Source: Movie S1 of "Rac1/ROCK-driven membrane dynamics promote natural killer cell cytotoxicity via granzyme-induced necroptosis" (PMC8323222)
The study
The authors co-culture primary human natural killer (NK) cells, purified from healthy donors' blood and pre-activated with IL-2 for 3 days, with several human epithelial cell lines. They use live-cell reporters to compare how NK cells act on different targets.

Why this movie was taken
It follows individual encounters between NK cells and MCF7 (human breast cancer) cells; no inhibitor is mentioned. The MCF7 cells express a granzyme B FRET reporter, shown as an overlay of CFP (blue) and YFP (green). Cleavage of its linker by granzyme B lowers YFP and raises CFP signal. NK cells are stained with LysoBrite (red), a marker of acidic organelles that labels their lytic granules. Both are overlaid on bright-field. One panel, 12 frames; the printed clock (apparently hours:minutes:seconds) runs from 1:41:15 to 2:03:14, about 2 min per frame on average. No scale bar is visible in the frames seen.

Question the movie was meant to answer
Where are the NK cells' lytic granules during contact with an MCF7 cell, and what happens to the shape and reporter signal of the MCF7 cell over the same period?

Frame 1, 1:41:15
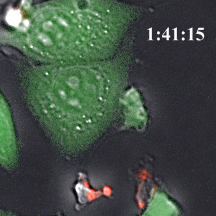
Natural killer cells kill by touch. After binding a target through activating and adhesion receptors, an NK cell normally draws its lytic granules to the microtubule-organising centre, moves them to the synapse and releases perforin and granzyme B. Perforin lets granzyme B into the target cytosol, where it cleaves caspases, Bid and, here, the reporter linker, so YFP should fall and CFP rise. LysoBrite follows the granules by their acidity, not their granzyme content, so the movie can relate granule position to protease activity and target shape.

At the start, the two large MCF7 cells are flat and well spread, with intact nuclear outlines and prominent nucleoli. Their reporter signal is YFP-dominated, giving no sign of granzyme B activity. An NK cell lies just beyond the lower margin of the central MCF7 cell, with no clear contact yet. It is elongated, and its granules are packed along one flank and into a stalked bulb rather than gathered toward that MCF7 cell; the bulb may be a uropod, the trailing end where migrating lymphocytes often carry granules. A second NK cell already abuts another MCF7 cell, but its granules are spread around its periphery, with no single cluster at the contact. That target remains YFP-dominated too.

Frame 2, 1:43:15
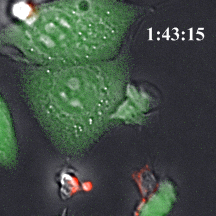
The free NK cell is crawling, with its granules carried at the rear. In two minutes it has moved roughly one cell width, mostly sideways below the central MCF7 cell. The granule-filled bulb trails behind on its stalk while a thin, unlabelled rim spreads ahead and toward the MCF7 tip. This strengthens the uropod reading: in migrating lymphocytes the microtubule-organising centre, and the granules with it, usually sits behind the nucleus. Only a fine process lies between the NK cell and the MCF7 tip, so firm contact is still not evident, and the granules have not turned toward this target.

The second NK cell has extended along its MCF7 partner's flank, and its earlier granule clumps are now strung out thinly, some along the contact. Adhesion is therefore growing without a tight granule cluster, perhaps because this cell is still probing or crawling.

Both targets stay YFP-dominated, with no detectable granzyme B activity. The central MCF7 cell remains flat and spread.

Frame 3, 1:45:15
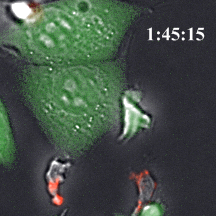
The free NK cell has turned toward the central MCF7 cell and reached its tip, front first. Its granule-poor, ruffled front now meets or nearly meets the thin MCF7 margin, while the granules and bulb have swung to the opposite end. The whole cell body turned, so the granules stayed at the rear, as expected for a uropod in a crawling lymphocyte. A lytic synapse would instead need the microtubule-organising centre to carry them forward. Contact is probably too recent for that, or activating signals are still too weak. The central MCF7 cell remains spread and YFP-dominated.

The second NK cell keeps a narrow contact through a granule-bearing extension, with other granules at its far end. Its partner has drawn back to the edge of the view with a rounded, refractile margin; part of it may simply lie out of sight. It shows no visible shift to CFP, so this change is not evidence of granzyme B activity. The small reporter-positive structure at the side of the central MCF7 cell, which looks like one of that cell's own ruffling lobes, has also contracted into a thicker, spiky form with no NK cell touching it. MCF7 cells can therefore probably change shape this fast on their own.

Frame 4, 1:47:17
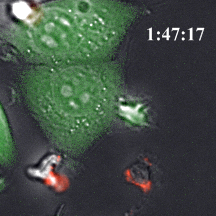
The free NK cell is now engaging the central MCF7 tip, but most of its granules still sit away from the contact. Its granule-poor body has bent around alongside the tip, and one small LysoBrite spot has appeared at the end nearest the MCF7 cell. The main mass remains in the bulb, which has swung to the other side and swollen into a rounder, more diffuse lobe. The spot could be a few granules moving forward, but whole-cell bending could also have placed it there. A thin MCF7 process now reaches into the gap beside the bulb, so the target is probably protruding or being pulled rather than retreating. It remains spread and YFP-dominated.

The second NK cell has lost its visible contact, and its partner has left the field. The NK cell has rounded up, with granules massed along the side that faced the partner. That partner showed no CFP shift while in view, so this encounter gives no evidence of a granzyme B hit, though later cleavage would be missed.

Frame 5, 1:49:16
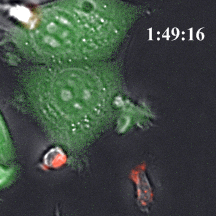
The NK cell has stopped crawling and committed to the central MCF7 cell, and its granules now lie on the target side. Within two minutes it has drawn in its bent body and stalked bulb and rounded up snugly against the MCF7 tip. Most of the LysoBrite signal forms one compact mass beside the thin MCF7 fringe, and only a small granule-bearing tail remains on the far side. Rounding and granule convergence fit a migratory cell receiving a stop signal and building a synapse, probably with dynein gathering granules at the microtubule-organising centre. However, the bulb was already on that side, so its retraction could account for some of this placement.

The MCF7 tip still extends fine protrusions around the contact and remains YFP-dominated, so there is no detectable granzyme B activity yet.

The second NK cell has elongated again with dispersed granules, as expected for renewed searching. The small contracted lobe at the side of the central MCF7 cell has re-spread and ruffled, and a thin protrusion has spread from its opposite flank. The target's cortex is thus still active at both flanks, and the lobe's earlier contraction was reversible.

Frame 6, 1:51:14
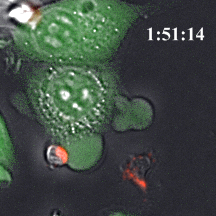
The NK cell has probably fired some of its lytic granules, and the central MCF7 cell is responding as if perforin had breached its membrane. The granules now form a crescent flush against the contact and the rear tail has almost gone, which strengthens the synapse reading. Within the same two minutes the MCF7 tip ballooned beside the synapse into a large, smooth bleb, about 2.5 NK-cell widths across, filled with reporter but without visible organelles. The ruffled side lobe ballooned too, and the thin protrusion on the opposite flank became a small smooth lobe, so the whole cortex is affected. Perforin pores would admit calcium and water and detach membrane from the actin cortex. In the same study's F-actin movie an MCF7 cell lost its sharp cortical actin within one to two minutes of granule contact, then blebbed. The nucleoli and perinuclear particles have become sharply contrasted, while the upper neighbour stays spread.

Plenty of LysoBrite remains. That does not argue against release, because NK cells reportedly discharge only 5-10% of their granules per kill (PMC9088006).

The reporter has already begun to fall. YFP is down by about a third in the thin cytoplasm and a fifth in the nucleus, and by almost a quarter over the cell and blebs together, so redistribution into the bleb is not the whole explanation. Swelling and reporter loss are not separated in time at this sampling.

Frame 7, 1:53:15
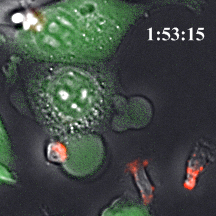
The injured MCF7 cell is draining its reporter quickly: its thin cytoplasm has fallen to just under 40% of its starting YFP and the side bleb to a similar level, while the synaptic bleb has hardly dimmed. Neighbouring MCF7 cells dim far less over these two minutes, so bleaching is unlikely. The summed YFP of cell and blebs is now only about 55% of its starting value. Dilution by swelling would lower the concentration without removing signal, so the reporter is probably leaking through damaged membrane. Granzyme B cleavage may contribute, but no CFP gain is visible. In the same study's SMMC-7721 movie CFP rose only gradually over the ten minutes and more after the first bleb, so it may be too early. The nucleus keeps about three quarters of its YFP, perhaps because the reporter leaves it slowly.

The bleb at the synapse has widened by about 5% and stays smooth and closed, so most of the swelling came in the previous interval. The NK cell remains attached, its granules still at the contact but looser and patchier, with no drop in total LysoBrite and so no sign of further release.

Nearby, the second NK cell has stretched out with granules at both ends, one reaching another MCF7 cell. A newly arrived NK cell carries its granules behind a ruffled front, again the crawling arrangement.

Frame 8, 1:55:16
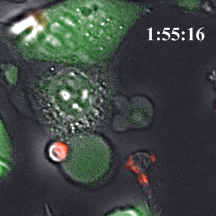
The MCF7 cell is still failing to control its volume, and its reporter loss has now reached the nucleus strongly. The bleb at the synapse has widened by only about 6%, but for a sphere that means roughly a fifth more volume, so water is probably still entering through unrepaired membrane. The bleb stays smooth and closed.

Nuclear YFP has fallen to about 45% of its starting level, though it still exceeds the thin cytoplasm, which is down to a fifth. This fits delayed exchange across the nuclear envelope. The side bleb has also faded, except for one small patch. The synaptic bleb behaves differently: it has dimmed slightly, but its summed signal is about what it was when it formed, so its dimming so far can be explained by dilution. A narrow neck may slow mixing with the drained cell body. No CFP gain is visible, so leakage remains the simplest explanation for the body, with some granzyme B cleavage not excluded; the upper neighbour stays bright.

The perinuclear particles have almost stopped moving, while those of the upper neighbour keep rearranging, so organelle transport is probably failing, perhaps through ATP loss.

The NK cell has rounded further, its granules again a compact mass at the contact, so it still holds a polarised store. The second NK cell has gathered its body away from the lower MCF7 cell but keeps a granule-bearing tail toward it; that target remains YFP-dominated.

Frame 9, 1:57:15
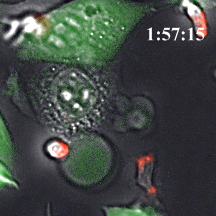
The injured MCF7 cell has now lost about 70% of its nuclear YFP, while its swelling has slowed: the synaptic bleb is only marginally wider and remains smooth and closed. The perinuclear particles are almost frozen. The nuclear rim and nucleoli stand out sharply and the nucleus has not shrunk or fragmented. That is weak evidence against apoptosis only six minutes after ballooning, and MCF7 cells lack caspase-3 (PMC2376174); rapid swelling and reporter loss are the stronger signs of membrane-injury death. The bleb still shows far more YFP than the cell body. Its thickness adds signal, but it also drains later, which fits slow exchange through its neck. Its summed signal has now begun to fall, so dilution alone no longer explains its fading. No CFP gain accompanies the loss, which favours leakage over cleavage alone, though granzyme B entry is not excluded.

The NK cell stays attached, rounded, its granules still at the contact.

The second NK cell has stretched back toward the lower MCF7 cell with granules at both ends, so it keeps probing or holding this target without gathering its granules there. The upper neighbour is in contact with a cell too: a refractile cell with blurred LysoBrite, probably an NK cell above the focal plane, has overlain its edge since the start, yet its YFP persists.

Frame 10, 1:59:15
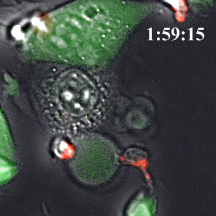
The MCF7 cell's swelling has reached a plateau while its reporter keeps draining. The synaptic bleb is no wider than two minutes ago and has only shifted slightly away from its attached killer, yet its summed YFP has fallen by about 15%. Loss without expansion argues against dilution as the main cause here and favours leakage through damaged membrane or slow exchange with the emptied cell body; cleavage could still contribute, but no CFP gain is visible. The nucleus is down to about a fifth of its starting YFP and stays round and unfragmented.

The first NK cell has followed the bleb, its remaining granules still against it, so it has not yet released its target.

The second NK cell has swung its body away from the lower MCF7 cell and touched the bleb's far side, while a thin granule-bearing tail still runs back toward the lower cell. Only a few granules are at the new contact; most lie along its flank and in the tail, fitting crawling on a tether more than a synapse. That lower cell has contracted and thickened but remains YFP-dominated, so it gives no sign of granzyme B activity.

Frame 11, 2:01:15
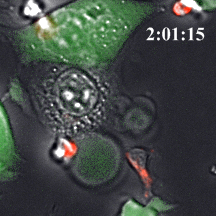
The injured MCF7 cell shows no recovery and probably is metabolically dead as well as permeabilised. Its nucleoli and perinuclear particles hold almost the same pattern as two minutes ago, as they have since about 1:55, whereas particles in the living upper neighbour keep rearranging. Organelle transport therefore stopped within a few minutes of ballooning, perhaps through ATP loss, and has not resumed. The synaptic bleb keeps its size and closed outline but its summed YFP drops by another 15%, with no visible CFP gain. The nucleus remains round and unfragmented, which is compatible with lytic death but too early to exclude a slower apoptotic programme.

The first NK cell stays attached, its compact granules facing the bleb. In other work, apoptosis of the target promotes NK-cell detachment (PMC9088006), so a death with little apoptotic signalling might explain this persistence, but it is not measured here.

The second NK cell has lost its brief contact with the bleb and keeps its tail on the lower MCF7 cell, its granules strung along its body without a synaptic cluster. That target has re-spread with a thin lamella and remains YFP-dominated, so its earlier contraction was reversible. The upper neighbour also keeps its YFP and has spread at its margin, despite the overlying refractile cell.

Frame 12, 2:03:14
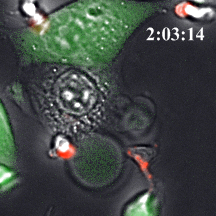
The injured MCF7 cell has settled into a dead, drained state. Its nucleoli and perinuclear particles have stayed almost in place again, and its nucleus is still a single unfragmented body with about a tenth of its starting YFP. The cell and its blebs together have lost about four fifths of their YFP. The synaptic bleb remains closed and about the same size, with the clearest residue. Lytic injury is therefore well supported. How much granzyme B cleavage contributed remains unresolved, because this overlay shows no measurable CFP gain and the leaking reporter removes the substrate.

The first NK cell has pivoted without letting go. Its granules still form a compact mass against the bleb, so it retains an acidic store and has not visibly disengaged about 16 minutes after engaging the tip and 14 minutes after rounding up on it. A small protrusion with a speck of LysoBrite now projects from its far side, possibly an early uropod.

The second NK cell spreads a largely granule-poor front close to the bleb, with one LysoBrite spot at the nearest corner and most granules trailing in a thin tether that still reaches the lower MCF7 cell. Its body has hardly advanced in two minutes, so it is held between the two rather than clearly leaving. The lower MCF7 cell has contracted again yet stays YFP-dominated, as does the upper neighbour, so visible damage remains confined to the target facing polarised granules.

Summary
NK cells patrol by crawling, then on recognising a target bring lytic granules to the contact and release perforin, which opens the target membrane, and granzymes, which enter it. Here one NK cell crawled below a spread MCF7 cell with its granules at the rear (1:41–1:45), reached the tip front first (1:45–1:47), then rounded up with its granules on the target side (1:49:16). By 1:51:14 the MCF7 cell had ballooned at the synapse and at both flanks, its nucleoli and particles sharply contrasted, and its YFP had already begun to fall: by a third in thin cytoplasm, a fifth in the nucleus and almost a quarter overall. The cytoplasm was largely drained by 1:55, when organelle movement had almost stopped; the nucleus followed, keeping about 45% at 1:55 and 30% at 1:57. Swelling levelled off by 1:57–1:59. By 2:03 about four fifths of the YFP was gone and the nucleus was still whole. This sequence probably reflects perforin injury followed by lytic death, though perforin itself was not imaged. Other MCF7 cells in view stayed YFP-dominated, including ones a second NK cell touched without clustering its granules.

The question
The movie answers the question partly. Granule position is clear: rear during crawling (1:41:15–1:45:15), mostly away from the contact at 1:47:17, on the target side at 1:49:16, and against it from 1:51:14 to 2:03:14. Shape is also clear: the MCF7 cell stays spread until 1:49:16, balloons by 1:51:14, and ends swollen and drained without nuclear fragmentation. The reporter answer is incomplete. YFP loss and ballooning appear in the same frame, so their order is not resolved. The loss of total signal points to leakage; dilution can explain only the early dimming of the synaptic bleb. No CFP gain is measurable, but that does not exclude granzyme B. In the study's SMMC-7721 movie, a target that bleb­bed within two minutes kept most of its YFP while CFP rose gradually over tens of minutes; the MCF7 cell lost its reporter within twelve. Separate CFP and YFP intensities, faster sampling and more encounters would be needed.

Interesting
1. The synaptic bleb keeps YFP longer than the cell body: its summed signal at 1:55 matches that at 1:51, then falls by over 40% by 2:03. A narrow neck or locally sealed membrane may isolate its cytosol. The difference is clear, although thickness exaggerates it; the cause is a guess. Photobleaching the bleb and adding an impermeant dye would test exchange and sealing.

2. The killer stays attached for at least 12 minutes after ballooning, still holding acidic granules. Target apoptosis promotes NK detachment in other work (PMC9088006), and MCF7 cells lack caspase-3 (PMC2376174), so weak caspase signalling may delay release. Persistence is certain within this window; the reason is speculative. Compare attachment times with a caspase reporter, in MCF7 cells with and without restored caspase-3.

3. The second NK cell repeatedly touches MCF7 cells without a synaptic granule cluster and stays tethered to its lower target, which contracts and re-spreads without visible injury. Such contacts may stay below the activation threshold, and the shape changes may be spontaneous. Confidence is moderate, because few encounters were seen and later damage would be missed. Imaging calcium in NK cells and a degranulation marker, alongside MCF7 cells cultured alone, would test both ideas.

